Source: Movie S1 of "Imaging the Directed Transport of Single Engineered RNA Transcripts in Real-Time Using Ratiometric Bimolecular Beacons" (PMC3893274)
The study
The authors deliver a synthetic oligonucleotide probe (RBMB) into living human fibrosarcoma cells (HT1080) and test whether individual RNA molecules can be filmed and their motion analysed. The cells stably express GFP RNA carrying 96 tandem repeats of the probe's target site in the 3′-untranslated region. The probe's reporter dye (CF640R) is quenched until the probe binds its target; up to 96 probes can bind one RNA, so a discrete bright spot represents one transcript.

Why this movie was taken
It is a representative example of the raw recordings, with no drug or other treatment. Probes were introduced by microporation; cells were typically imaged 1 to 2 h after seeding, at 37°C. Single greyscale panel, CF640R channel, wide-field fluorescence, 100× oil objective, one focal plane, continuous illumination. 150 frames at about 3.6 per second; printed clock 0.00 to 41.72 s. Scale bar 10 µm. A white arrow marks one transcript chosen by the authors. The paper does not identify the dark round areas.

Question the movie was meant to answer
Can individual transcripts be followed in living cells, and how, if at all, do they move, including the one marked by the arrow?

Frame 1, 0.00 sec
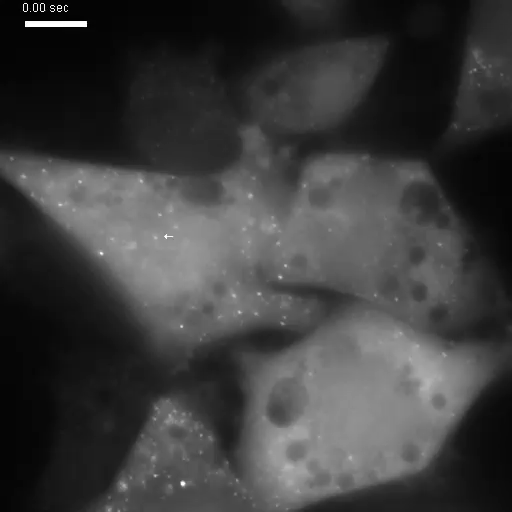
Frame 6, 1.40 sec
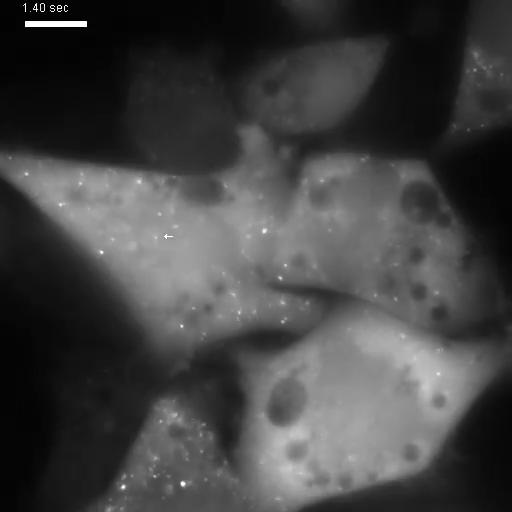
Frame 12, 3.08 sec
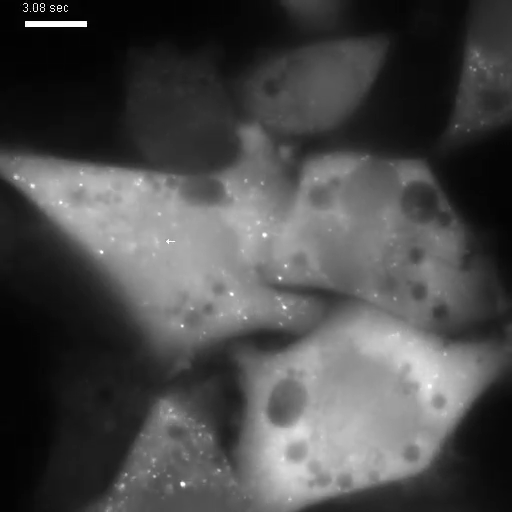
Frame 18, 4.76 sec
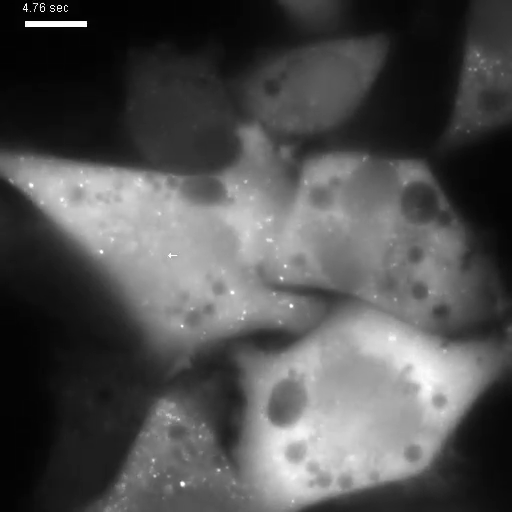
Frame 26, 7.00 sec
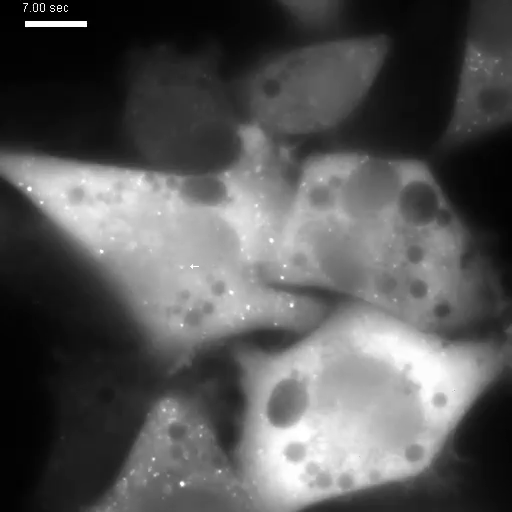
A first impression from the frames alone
Diffuse probe signal rises for about 14 s under steady illumination, mainly in cytoplasm, then declines while bound spots fade. Seen: haze brightens strongly in the cytoplasm up to about frames 47-60, far less over presumed nuclei, so nuclear outlines emerge. It then dims to the end. Discrete spots do not brighten with it. Established: continuous excitation normally bleaches a dye from the start, so a rise needs a second process. Inference: light may destroy the quencher on unbound cytoplasmic probe before it destroys CF640R, or it may alter the probe through reactive oxygen. If so, illumination itself creates false 'unquenched' signal, which lowers spot contrast and could bias transcript counts. Focus drift is less likely because it would not readily raise cytoplasm and not nuclei in several cells while the dark areas sharpen. Display saturation in the rounded cell limits measurement there.

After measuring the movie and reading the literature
Unbound RNA probe brightens under imaging light
In three full-length movies the faint glow of probe in the cytoplasm rose to about 1.3 to 2.3 times its start over some 14 seconds of light, more than in the nucleus in all nine cells compared, while most spots on RNA did not rise with it; light damaging the part that keeps unbound probe dark would explain this, but that cause was not tested.

What cannot be tested here comes first: these files contain no quencher-free probe, no interrupted light, no probe without cells and no lamp record. The cause below is therefore inference.

The probe should be dark until it meets its RNA. Bound probe appears as spots, unbound probe as haze. A dye under steady light normally fades. Here haze first brightens. In S1 the mean of unsaturated pixels goes from 60.5 to 92.2 by frame 50 and ends at 53.3, with cell-free background flat during the rise. All three full-length movies, S1 to S3, do this. In 9 of 9 cells with both parts measurable, cytoplasm rose more (1.52-2.31 times) than nucleus (1.14-1.48); a tenth, less certain pair agrees.

Bound spots behave differently. Haze rose beside 227 of 227 linked spots, while median spot amplitude fell to 0.73, 0.79 and 0.86 after about 14 s in S1, S2 and S3. This is not uniform: 64 of 227 spots were brighter than at start and 23 rose more than their own haze. In S1 the typical spot-to-haze ratio roughly halves by frame 60, with amplitude loss explaining about a quarter.

Several results speak against a simple story. S5 is flat and S6 rises only about 10% in cytoplasm; I could not place these clips in any stream. A spot-rich cell in S1 rises only 1.30-1.38 times. Relative edges sharpen by 14-23%, and some large dark areas deepen, so focus or shape change may contribute. As the main cause it fits poorly: early spot width is steady, several small dark areas hold depth, and total light rises by half. A lamp or display change would lift everything alike, and does not fit 9 of 9 cells.

The rise is nearly proportional to starting haze in S1 and S2, as a process within each probe would give. The published design puts an Iowa Black quencher beside CF640R when closed and far away when bound. Its destruction by light would raise unbound haze and spare spots. Probe opening, oxidation, or loss of the AF750 acceptor would look alike. I put light-linked dequenching at 0.7 and quencher destruction at 0.45.

The source text mentions photobleaching only, and its two figures plot no haze. The nearest opened paper, PMC3753654, notes unbound-probe background and bleaching, but no light-driven rise in the passages read. Dequenching on acceptor bleaching is a known principle (abstract). What is left as new is this instance, useful as a caution for beacon imaging.

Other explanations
1) Lamp warm-up, gain or display rescaling (~0.05): should lift nuclei, spots and cytoplasm by one factor; contradicted in 9 of 9 cells and by spot medians. 2) Focus or cell-shape change (~0.1 as main cause, likelier as a contributor): edge steepness up 14-23% and some large dark areas deepen; but early spot width is steady, several small dark areas keep depth, and field-wide mean rises by half. 3) Light-driven opening, cleavage or release of probe by oxidation (~0.15): dequenching too, indistinguishable here. 4) Loss of AF750 as energy acceptor (~0.08): 18 bp from the quencher end, so should matter less than contact quenching; untested. 5) Probe moving from nucleus to cytoplasm (~0.04): nuclei also rise in 9 of 9. 6) GFP red photoconversion (~0.02): 620/60 excitation. 7) Late hybridisation or nuclease opening (~0.03): would need to start anew with each recording.

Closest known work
Nearest opened: PMC3753654 (passages), same probe and cell line: unbound RBMBs give background in thick cells, some quenching persists after hybridisation, photobleaching noted; no light-driven haze rise in the passages read. New here: the rise itself and its compartment difference. PMC5431543 (passages): Iowa Black RQ beacons; nuclear false positives from degradation or non-specific binding; no quencher bleaching in passages read. PMC7643006 (passages): dye-quencher hairpins that blink reversibly; different effect. PMC12235510 (keyword read): no match. PMC1995760 (abstract only): donor dequenching on acceptor bleaching, the general principle, with fluorescent proteins. Ten title/abstract searches of open papers found no report for RBMBs; closed papers were not searched.

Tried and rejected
NMF components were inconsistent between movies. Fitted rates are degenerate and not quoted as real. Blind spot counts per frame rejected since the threshold picks up noise. An earlier edge-profile printout was cut off; redone in a check, and it leans against a pure intensity change. Matching S5 and S6 to S1-S3 found no convincing source, so I drop the suggestion that they are later excerpts of these movies; they may be later parts of other streams, which is unknown. The first wording 'spots never brighten' is withdrawn.

